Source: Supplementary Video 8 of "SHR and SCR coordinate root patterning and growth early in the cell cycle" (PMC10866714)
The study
The authors use long-term light sheet and confocal imaging of living Arabidopsis roots to follow two transcription factors, SHORTROOT (SHR) and SCARECROW (SCR), in single nuclei, and ask how they relate to each other and to cell division. The shr2 mutant has a single ground tissue layer instead of separate endodermis and cortex.

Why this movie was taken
It follows both factors together after SHR is switched on with dexamethasone (dex) in a growing shr2 root. Green is SHR-GFP, made from a dex-inducible construct using the SHR promoter; magenta is SCR-mKATE2 under the SCR promoter; blue/cyan is the nuclear marker H2B-CFP, used for normalization. Single panel: registered median longitudinal light sheet slices, 15 min apart. The printed clock runs from 01:40:00 to 47:10:00 (apparently h:min:s, probably since induction). The caption gives 10 μM dex, but the main text lists 40, 20 and 0.4 μM for light sheet runs, so the dose is uncertain. Scale bar length is not stated.

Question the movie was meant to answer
How do SHR and SCR signals change over time and place after induction, and do cell divisions change?

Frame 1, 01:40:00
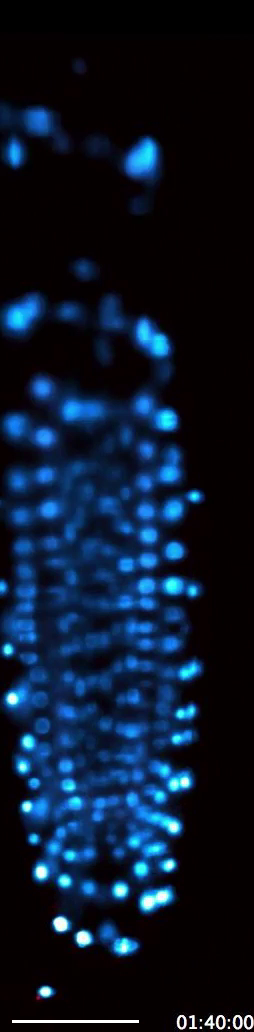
This is the growing tip of an shr2 root, with the root cap at the lower end, the dividing meristem above it and larger, elongating cells further shootward. H2B-CFP marks chromatin, so each spot is a nucleus: files of outer nuclei flank the crowded, narrow nuclei of the stele.

In wild-type roots, SHR is made in the stele and moves one cell layer outward, where it binds SCR, boosts SCR transcription and is held in the nucleus. Together they activate targets such as the cyclin CYCD6;1, and the daughter of the ground tissue initial divides lengthwise to form endodermis and cortex. Without SHR that division fails, leaving a single ground tissue layer. Dex now restores SHR from its own promoter, so the movie can ask when SHR arrives in each nucleus, how SCR follows, and which cells then divide.

At 1 h 40 min the root still appears to be in its mutant state. Only H2B-CFP is evident, with no clear SHR-GFP in the stele or SCR-mKATE2 in the ground tissue. Transcription may have begun, but fluorescent protein probably has yet to be made, mature and accumulate. The near-white root cap nuclei most likely reflect saturated H2B-CFP rather than SHR and SCR together.

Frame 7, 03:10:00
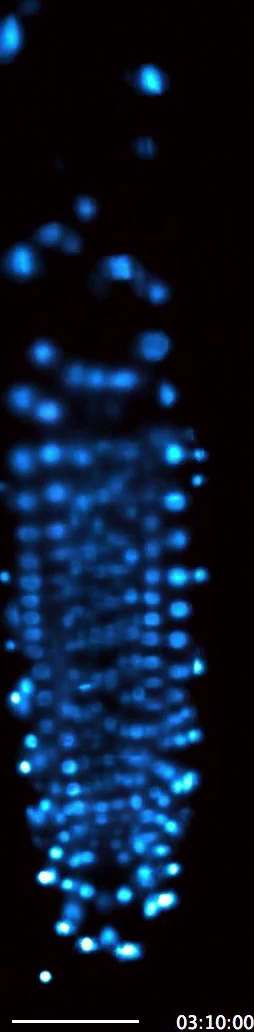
The root keeps growing while the SHR–SCR response stays below detection. By 3 h 10 min neither SHR-GFP in the stele nor SCR-mKATE2 in the ground tissue stands out from H2B-CFP. The inducible system probably still has to accumulate SHR transcript and mature, fluorescent protein. A small amount of SHR below detection cannot be excluded, so this does not show that the pathway is inactive.

Growth follows the usual root gradient: nuclei near the tip hardly shift, upper meristem nuclei move slightly, and the large nuclei of the elongation zone are carried progressively farther shootward as the cells between them lengthen. This expansion precedes any visible SHR. Nuclei appearing among those elongating cells are most likely entering the optical section rather than arising by division.

In the mid-meristem stele, one short, bright, roughly transverse bar of H2B-CFP could be a metaphase plate, which would fit ordinary division lengthening a file. No lengthwise division of the ground tissue is evident.

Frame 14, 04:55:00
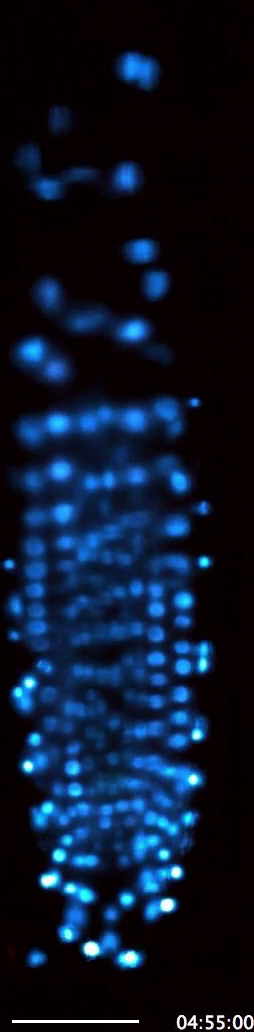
The meristem is still making and expanding cells in its mutant arrangement, about 5 hours after the likely induction time. In the outermost file, probably epidermis, one nucleus splits at about 04:10 into two condensed H2B-CFP bars. By 04:25 these have become two rounded nuclei stacked along the root axis. That is a transverse division, which lengthens the file without adding a layer. The earlier bright bar in the stele disperses within 15 minutes, consistent with a cell leaving metaphase.

Elongation carries the upper nuclei shootward while those near the tip stay almost in place, so growth continues without a visible SHR response.

SHR-GFP still does not stand out in the stele. A faint SCR-mKATE2-like tint appears in a few upper nuclei just outside the stele, perhaps ground tissue. It could be the residual SCR expression known in *shr* mutants, but red background also rises slightly, so I would not call it induction. No lengthwise ground tissue division is evident.

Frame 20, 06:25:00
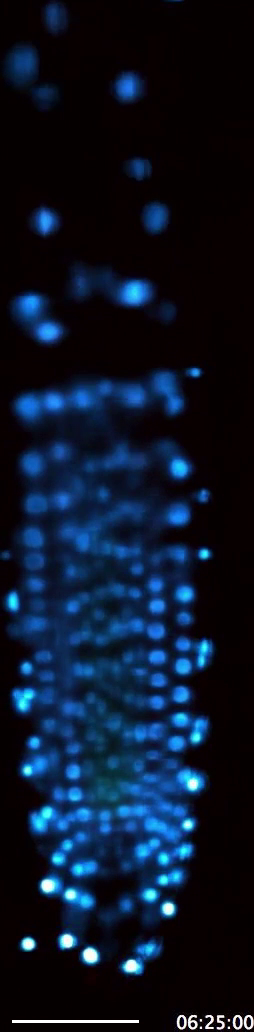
The stele has begun making detectable SHR. SHR-GFP low in the stele lifts off its flat starting level at about 04:40 to 05:10, shows as a faint haze by 05:25, and is clear by 06:25, strongest in the youngest stele just above the stem cell niche and weaker shootward. That matches where the SHR promoter is active. The signal fills the tissue between nuclei rather than marking sharp spots, as expected for stele cells, where SHR is known to occupy both cytoplasm and nucleus. The lag of roughly five hours probably combines dex uptake, transcription, translation and GFP maturation, plus the time needed to rise above background.

The flanking ground tissue nuclei do not yet show distinct SHR-GFP, so either little protein has moved outward or it remains below detection. SCR-mKATE2 has not risen either: the faint tint in upper nuclei fades as they are carried shootward, which weakens any reading of it as early induction.

An outer-file nucleus splits transversely at 05:10 to 05:25, another ordinary file-lengthening division. No lengthwise ground tissue division is evident.

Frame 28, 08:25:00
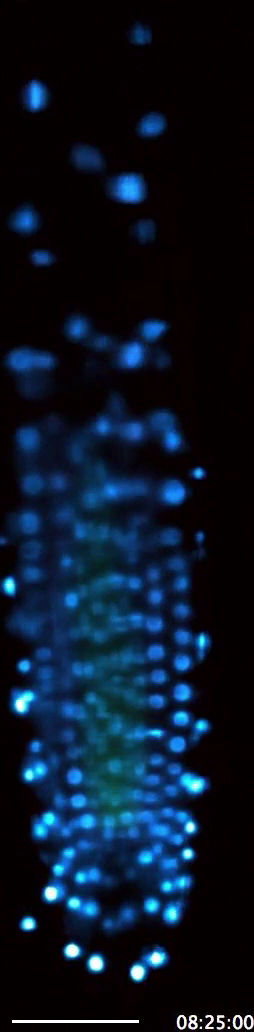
The stele is accumulating SHR along its length. SHR-GFP, at first mainly a haze just above the stem cell niche, strengthens there and by about 07:10 to 08:25 extends shootward through most of the meristematic stele, still strongest near the niche. Stele cells at many positions have probably switched on the construct, with older cells crossing detection later because they make less SHR. Growth carries labelled cells only a short way here, so displacement alone is unlikely to explain the spread.

The flanking ground tissue nuclei still show mainly H2B-CFP, without distinct SHR-GFP or SCR-mKATE2. SHR movement may have begun, but too little has arrived to see, or SCR-mKATE2 has yet to be made and mature.

Division continues in its existing orientation: transverse H2B-CFP bars, probably metaphase plates, appear in the stele at 08:10 and in the file beside it, probably ground tissue, at 08:25. The latter plate predicts a file-lengthening division, not a new layer. Upper nuclei separate as their cells elongate, so early SHR accumulation has not visibly stopped growth.

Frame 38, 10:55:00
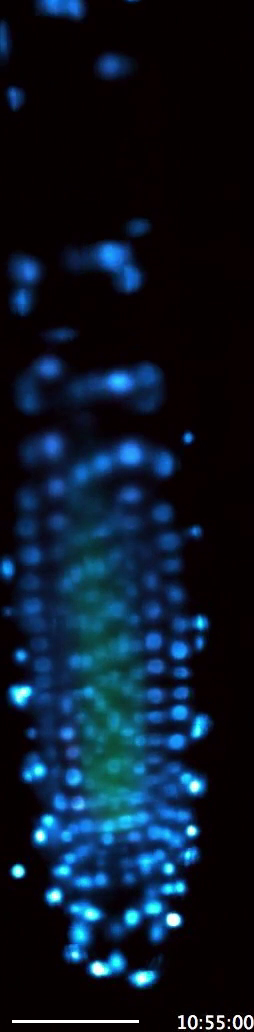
The stele keeps building up SHR, and the neighbouring ground tissue may be starting to answer. SHR-GFP rises steadily to 10:55, still strongest just above the stem cell niche, and is now clearer in the upper meristematic stele. Its sharp lateral edge shows that most detectable protein remains in the cells that make it. In the files flanking the stele, a few nuclei take on a faint violet tint by about 10:25 to 10:55, including some low in the meristem near the strongest SHR. This could be the first SCR-mKATE2, switched on by SHR too scarce to see, but it is close to background and must strengthen to count as induction.

Divisions remain file-lengthening. In an outer file, probably epidermis, a transverse metaphase plate at 10:10 separates into two bars stacked along the root axis at 10:25. No lengthwise ground tissue division is evident. Upper nuclei keep moving shootward as their cells elongate, so growth continues while SHR accumulates.

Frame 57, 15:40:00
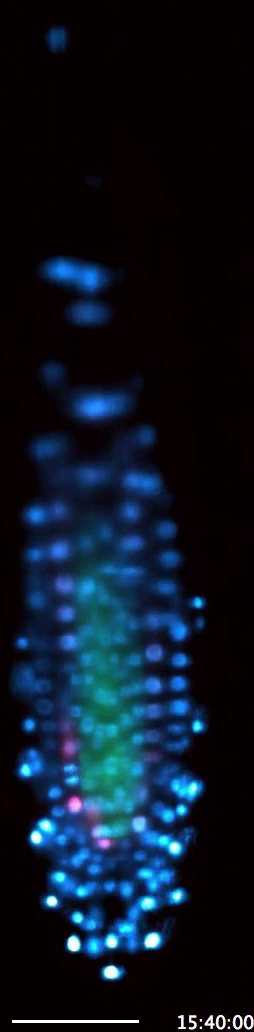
The ground tissue now clearly responds to SHR by making SCR, beginning next to the stem cell niche. The lowest flanking nucleus on one side of the stele turns distinctly SCR-mKATE2 positive by about 12:00 and keeps strengthening. One nucleus just beneath the stele, at about the quiescent centre position, follows by 13:10 to 14:10, as does a nucleus two places higher in the first file, while the opposite file lags. This supports the faint tint at 10:55 as early induction low in the meristem. The violet nuclei farther shootward are different: they appear together at 11:55, as the section shifts, and hardly strengthen by 15:40, so they are not evidence that the response has spread there.

SHR-GFP stays strongest in the stele, with none distinct in the responding nuclei. Probably a little SHR moves out and starts SCR transcription, which SCR's known self-activation could then amplify. That, plus mKATE2 maturation, could explain the lag of several hours and the uneven response between cells.

Between two SCR-positive nuclei in the same file, a weakly labelled nucleus becomes two bars stacked along the root axis at 15:40. This is a transverse division, so SCR induction has not yet visibly produced a new layer.

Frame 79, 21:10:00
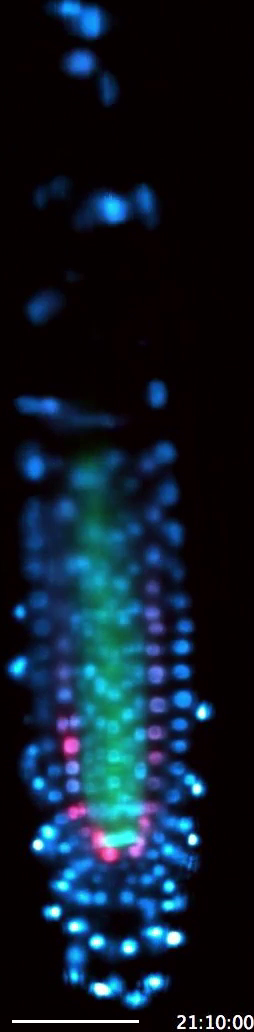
The ground tissue has begun its lengthwise divisions. The first is in the lowest SCR-rich cell of the early-responding flank, next to the niche. At 19:10 its SCR-mKATE2 leaves the nucleus and fills the cell around condensed H2B-CFP, as expected once the nuclear envelope breaks down. Two bars lie side by side across the root axis at 19:25, and two SCR-positive nuclei follow by 19:40. This was the first flanking cell to make distinct SCR, about seven hours earlier. Higher in that file, a cell with much weaker SCR forms a metaphase plate along the root axis at 20:40 and two side-by-side nuclei by 21:10. Its neighbour, the brightest cell in the file, has not yet divided, so division order does not simply follow SCR level.

The SCR response keeps spreading. Nuclei around the base of the stele, including the probable quiescent centre, become strongly positive, and the low flank of the lagging side follows by 17:25 to 18:25, with weaker nuclei shootward. There, a weakly SCR-positive cell high in the file divides transversely at 19:25 to 19:55, so file-lengthening division continues in ground tissue.

SHR-GFP reaches the shootward end of the meristematic stele by 21:10 and builds up in a bright band at the stele base; lasting hours, this is not a metaphase plate.

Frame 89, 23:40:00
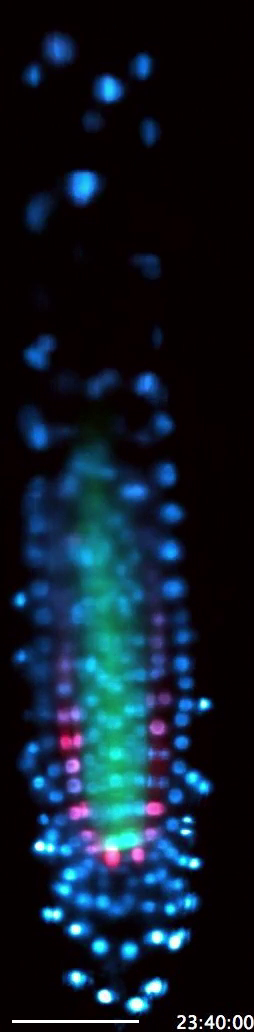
The ground tissue is now adding a layer on both sides of the stele. On the early-responding flank, the nucleus that stayed brightest for SCR-mKATE2 loses its outline at 22:40, when SCR fills the cell around a metaphase plate lying along the root axis. Two bars separate across the axis at 22:55, and two SCR-positive nuclei lie side by side by 23:10. Just shootward, the pair born near 20:55 stays side by side.

The opposite file starts too. A cell with only modest SCR, well above the niche, has a plate along the root axis at 22:25 and side-by-side nuclei by 22:55. Lower down, two more cells enter mitosis together: SCR spreads around condensed H2B-CFP at 23:25, and by 23:40 each has chromatin separating across the root axis. These cells never became as bright as the first, so very high SCR is not needed, whereas their brighter neighbours have not divided.

Orientation depends on the cell. An epidermal-position cell on the same side divides transversely at 21:55 to 22:10, and the weakly SCR-positive cell just above the new pair does so at 23:25 to 23:40. SHR-GFP remains strong in the stele but indistinct in dividing cells, consistent with small amounts of SHR sufficing.

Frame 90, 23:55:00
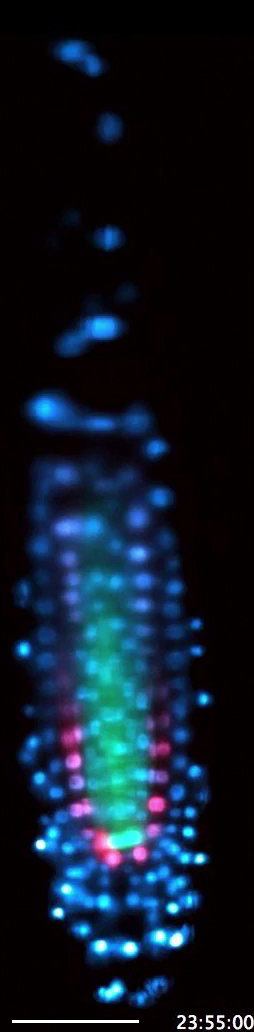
The root is seen through a tilted plane, but the lower meristem remains recognisable. Nuclei in the elongation zone and upper meristem are exchanged at once, which growth could not do in one step, while those near the tip stay almost in place. I would therefore read no division, loss of SCR or burst of elongation from the shootward part of this step.

Low in the meristem the new layer can be followed across it. On the early-responding flank, the side-by-side daughters made at 22:55 and the lowest pair keep their order, with the two still undivided nuclei between them. On the opposite flank, the two cells that were separating their chromatin at 23:40 are matched by two side-by-side pairs of SCR-mKATE2 nuclei, as expected from completed lengthwise divisions. A third pair above them cannot be matched, because a round nucleus lay at about that level before.

SHR-GFP still fills the meristematic stele and its basal band, and SCR is strongest in the adjoining niche and lower ground tissue on both sides. Farther shootward, single files of violet nuclei now flank the stele. They may be undivided ground tissue with little SCR, but a similar tint before induction means weak signal there is not secure evidence of a response.

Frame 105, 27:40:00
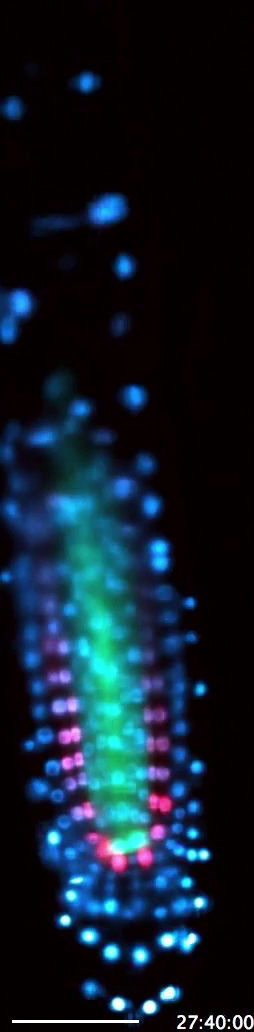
The ground tissue is now forming a second layer on both sides of the stele, and three lengthwise divisions follow within about 45 minutes. On one flank the lowest bright cell releases its SCR-mKATE2 around condensed H2B-CFP at 26:25, shows two sets of chromatin side by side at 26:40, and has two SCR-positive nuclei by 26:55.

On the other flank, the two sisters born from the transverse division at 15:40 divide in their turn. The upper, richer in SCR, condenses at 26:10 and separates across the root axis at 26:25; the lower, with clearly less SCR, does the same one step later. Sisters with unequal SCR thus divide lengthwise within 15 minutes of each other, nearly 11 hours after birth. Probably SHR and SCR set the orientation, while cell cycle stage largely sets the moment.

New daughters both keep SCR at first. By 27:40 side-by-side pairs occupy several consecutive levels in both files. Those farther shootward sharpen as the section shifts, so some may have divided earlier, out of view. The diffuse SCR higher on the sisters' flank from 23:55 to 25:40 lasted too long for mitosis and was probably blur.

SHR-GFP now reaches the base of the elongation zone, probably through accumulation and growth, helped by a more central section.

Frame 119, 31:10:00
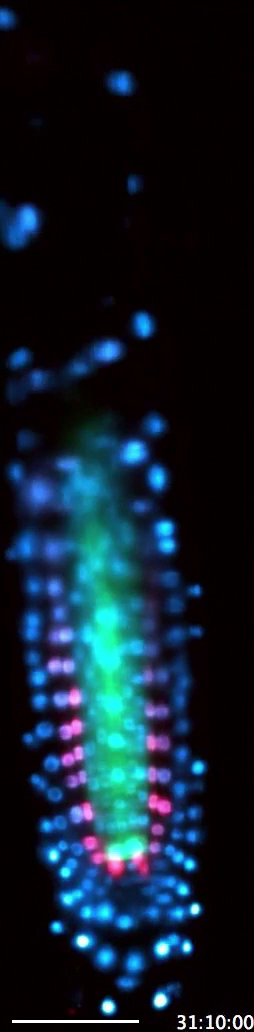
A cell in the initial's position now divides transversely, as a wild-type ground tissue initial does before its daughter divides lengthwise. The lowest SCR-positive cell on one flank, touching the niche, forms a plate across the root axis at 27:55. Two bars are stacked at 28:10, and two SCR-mKATE2 nuclei lie one above the other by 28:25 and stay undivided. SCR-positive ground tissue therefore still makes file-lengthening divisions, here probably renewing the initial and supplying a daughter. I see no new lengthwise division.

The pairs made earlier stay side by side at several consecutive levels on both flanks. In the older ones the two nuclei now differ: in the first-born pair beside the niche, and in the one born near 20:55, the outer nucleus has roughly half the inner one's SCR by 31:10. In the pair born at 26:40 both are still about equally bright. This fits a gradual endodermis-cortex difference after division.

SHR-GFP low in the stele levels off after about 28 hours, so production and loss may be nearing balance there, although the brightest nuclei are saturated. Its shootward limit hardly advances, probably because the section tilts, since older nuclei at the top change too. A transverse bar at the stele's edge at 30:40 suggests that file-lengthening division continues there.

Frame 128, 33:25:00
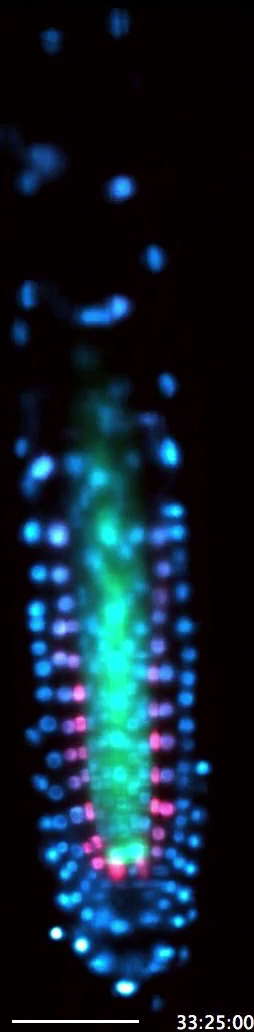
The two ground tissue layers are taking on different identities, and another lengthwise division extends them toward the niche. In several side-by-side pairs on both flanks, the inner nucleus keeps strong SCR-mKATE2 while its outer neighbour fades to mainly H2B-CFP. This matches the wild type, where endodermis sustains SCR and cortex does not, probably because only the inner daughter still receives enough SHR from the stele. The low pair born at 26:40 remains bright in both nuclei, consistent with its more recent division and slow loss of inherited SCR.

On the early-responding flank, a low SCR-rich cell just below the first pair becomes dim and diffuse at 32:25, with condensed H2B-CFP inside. By 32:55 two SCR-positive nuclei lie side by side, slightly oblique because the file curves here around the stele base, and they stay so. That is a lengthwise division, and its inner daughter touches the stele. On the opposite flank, the upper daughter of the 28:10 transverse division stays round and undivided with modest SCR.

Brief transverse bars in the stele at 31:55 and 32:40 suggest file-lengthening divisions continue. Upper stele nuclei sharpen as SHR-GFP reappears farther shootward, so its earlier limit partly reflected tilt rather than loss of SHR.

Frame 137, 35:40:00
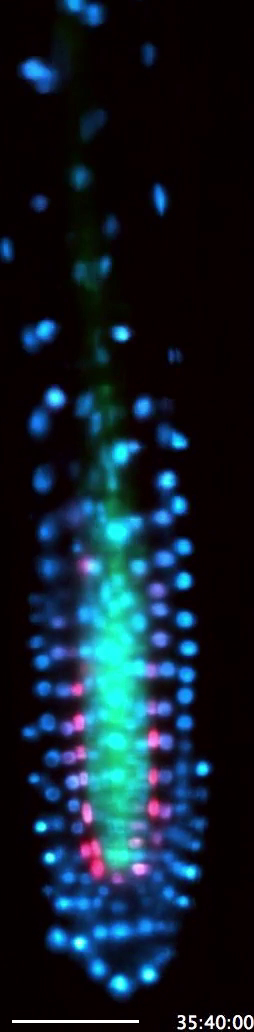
The new outer layer starts to behave as a file of its own. In the first pair, born at 19:25 beside the niche, the outer, SCR-poor nucleus forms a transverse metaphase plate at 33:40. Two bars are stacked along the root axis at 33:55, and two nuclei follow by 34:10, while its SCR-rich inner sister does not divide. About 14 hours after the lengthwise division, the cortex-like daughter has thus returned to file-lengthening division rather than adding another layer.

Along both flanks, nuclei touching the stele retain strong SCR-mKATE2 while many outer partners stay weak. In the pair born at 26:40 the outer nucleus, still bright at 33:25, is clearly weaker than the inner by 34:55, so the difference appears some eight hours after birth. An SCR-positive nucleus beside the upper stele appears from about 35:10; it probably entered the section rather than responding anew, but suggests some older cells hold SCR too.

By 35:40 a thin, faint SHR-GFP strand runs through the elongation zone. It appears as the section tilts, and its weakness there fits lower production and dilution by growth. The basal SHR band and quiescent centre SCR fade as root cap nuclei rearrange, so I would not call this loss. A transverse bar at the stele's edge at 34:55 suggests continued division there. No new lengthwise division is clear.

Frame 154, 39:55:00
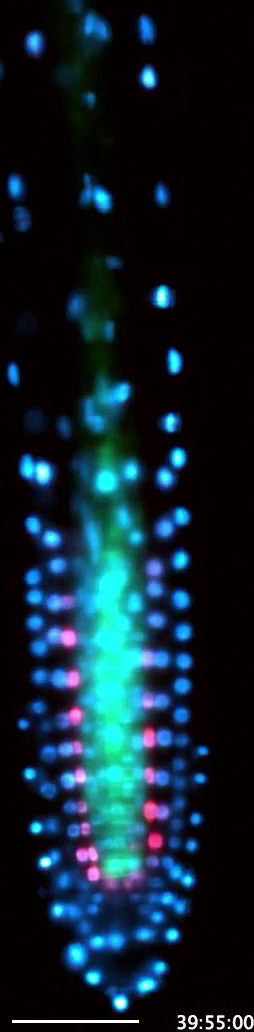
The inner layer now lengthens by its own transverse division. In the first pair beside the niche, the inner, SCR-rich nucleus gives way at 38:10 to bright condensed H2B-CFP amid diffuse SCR-mKATE2. Two bars are stacked along the root axis at 38:25, and two SCR-positive nuclei follow by 38:40, each beside one of the two cells its outer sister had already made. The outer daughter divided about four and a half hours earlier, so the layers now keep separate division times. Both inner daughters keep SCR, which division in this orientation therefore does not switch off.

In the planes seen over these four hours, nuclei touching the stele hold strong SCR while their outer partners stay weak or mainly H2B-CFP, probably because inner cells maintain it through continued SHR supply and SCR self-activation. The small pair low on that flank, born at 32:55, stays side by side with both nuclei still SCR-rich.

SHR-GFP remains strong in the meristematic stele. Its strand in the elongation zone breaks up by 36:25 and returns by 39:55, as upper nuclei are exchanged, so this is tilt rather than SHR turning off. SCR near the quiescent centre, faint at 35:40, is visible again at 39:55. Between 36:25 and 38:25, several older nuclei flanking the upper stele show modest SCR, suggesting that the response reaches the meristem's shootward end.

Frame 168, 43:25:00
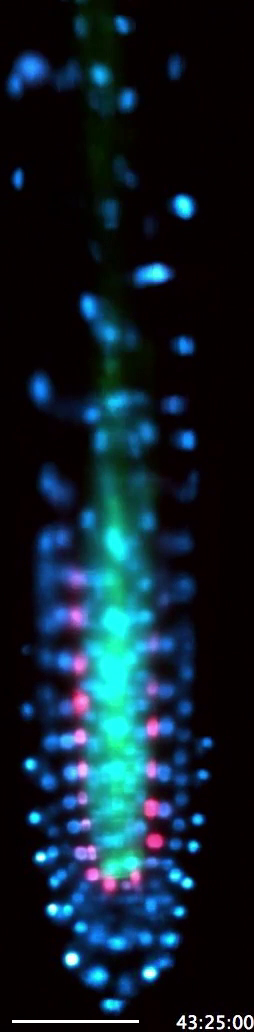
The ground tissue is holding its new two-layered pattern rather than remaking it. Several inner nuclei on one flank can be followed as growth carries them slowly shootward, and they keep SCR-mKATE2 while their outer partners stay mainly H2B-CFP. SCR therefore persists in individual endodermis-like cells, probably through continued SHR supply and SCR self-activation.

The lowest pair on that flank, born side by side at 32:55, now shows the same difference: both nuclei were SCR-rich at 39:55, but the outer turns paler by 41:55 to 43:25 while the inner stays bright. The outer daughter thus again loses SCR many hours after division.

On the other flank, the lowest bright nucleus has not divided lengthwise. It is most likely the upper daughter of the transverse division at 28:10, now much richer in SCR than at 33:25; the rise fell partly in a period of tilt, so its timing is uncertain. It stays bright for these 3.5 hours without dividing, so high SCR alone does not trigger division at once.

A row of SCR-positive nuclei beneath the stele, at about the quiescent centre, is clear from 41:10 on, with SHR-GFP strong just above. SHR also continues as a faint strand into the elongation zone. Upper outer files blur as this happens, so tilt probably explains the clearer niche and the loss of weak SCR high on one flank.

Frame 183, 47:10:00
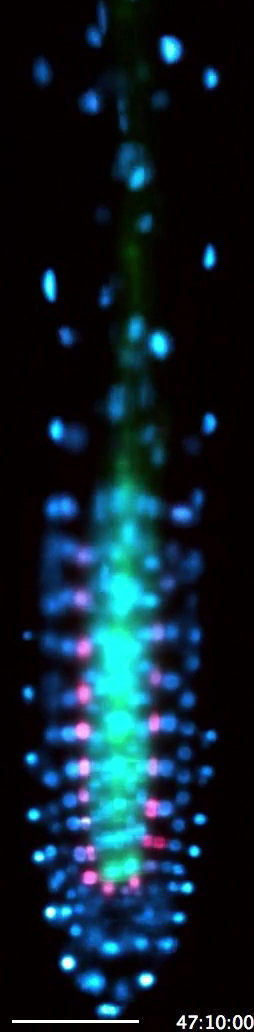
A ground tissue cell near the stem cell niche now divides lengthwise, so new layers are still forming almost two days after induction began. The lowest SCR-rich nucleus on one flank, round at 43:55, turns dim and diffuse at 44:10, as expected when its nuclear envelope breaks down and releases SCR-mKATE2. By 44:40 two SCR-positive nuclei lie side by side across the root axis, and they stay so. This cell is most likely the upper daughter of the transverse division at 28:10. An initial-like cell thus first divided across the root, and about 16 hours later its daughter divided along it, the order known from the wild type. It held high SCR for at least five hours first, so timing likely also depends on cell cycle stage.

Both daughters remain SCR-rich at 47:10, whereas older pairs shootward keep SCR mainly in the inner nucleus. The pair just above, born at 26:40, shows the course: its outer nucleus matched the inner at first, but by 47:10 carries about a quarter of its SCR relative to H2B-CFP. The outer cell therefore loses inherited SCR slowly, rather than being born without it.

SHR-GFP stays strong in the stele and indistinct in the dividing cell. Elongation still carries upper nuclei shootward, so growth continues alongside repatterning.

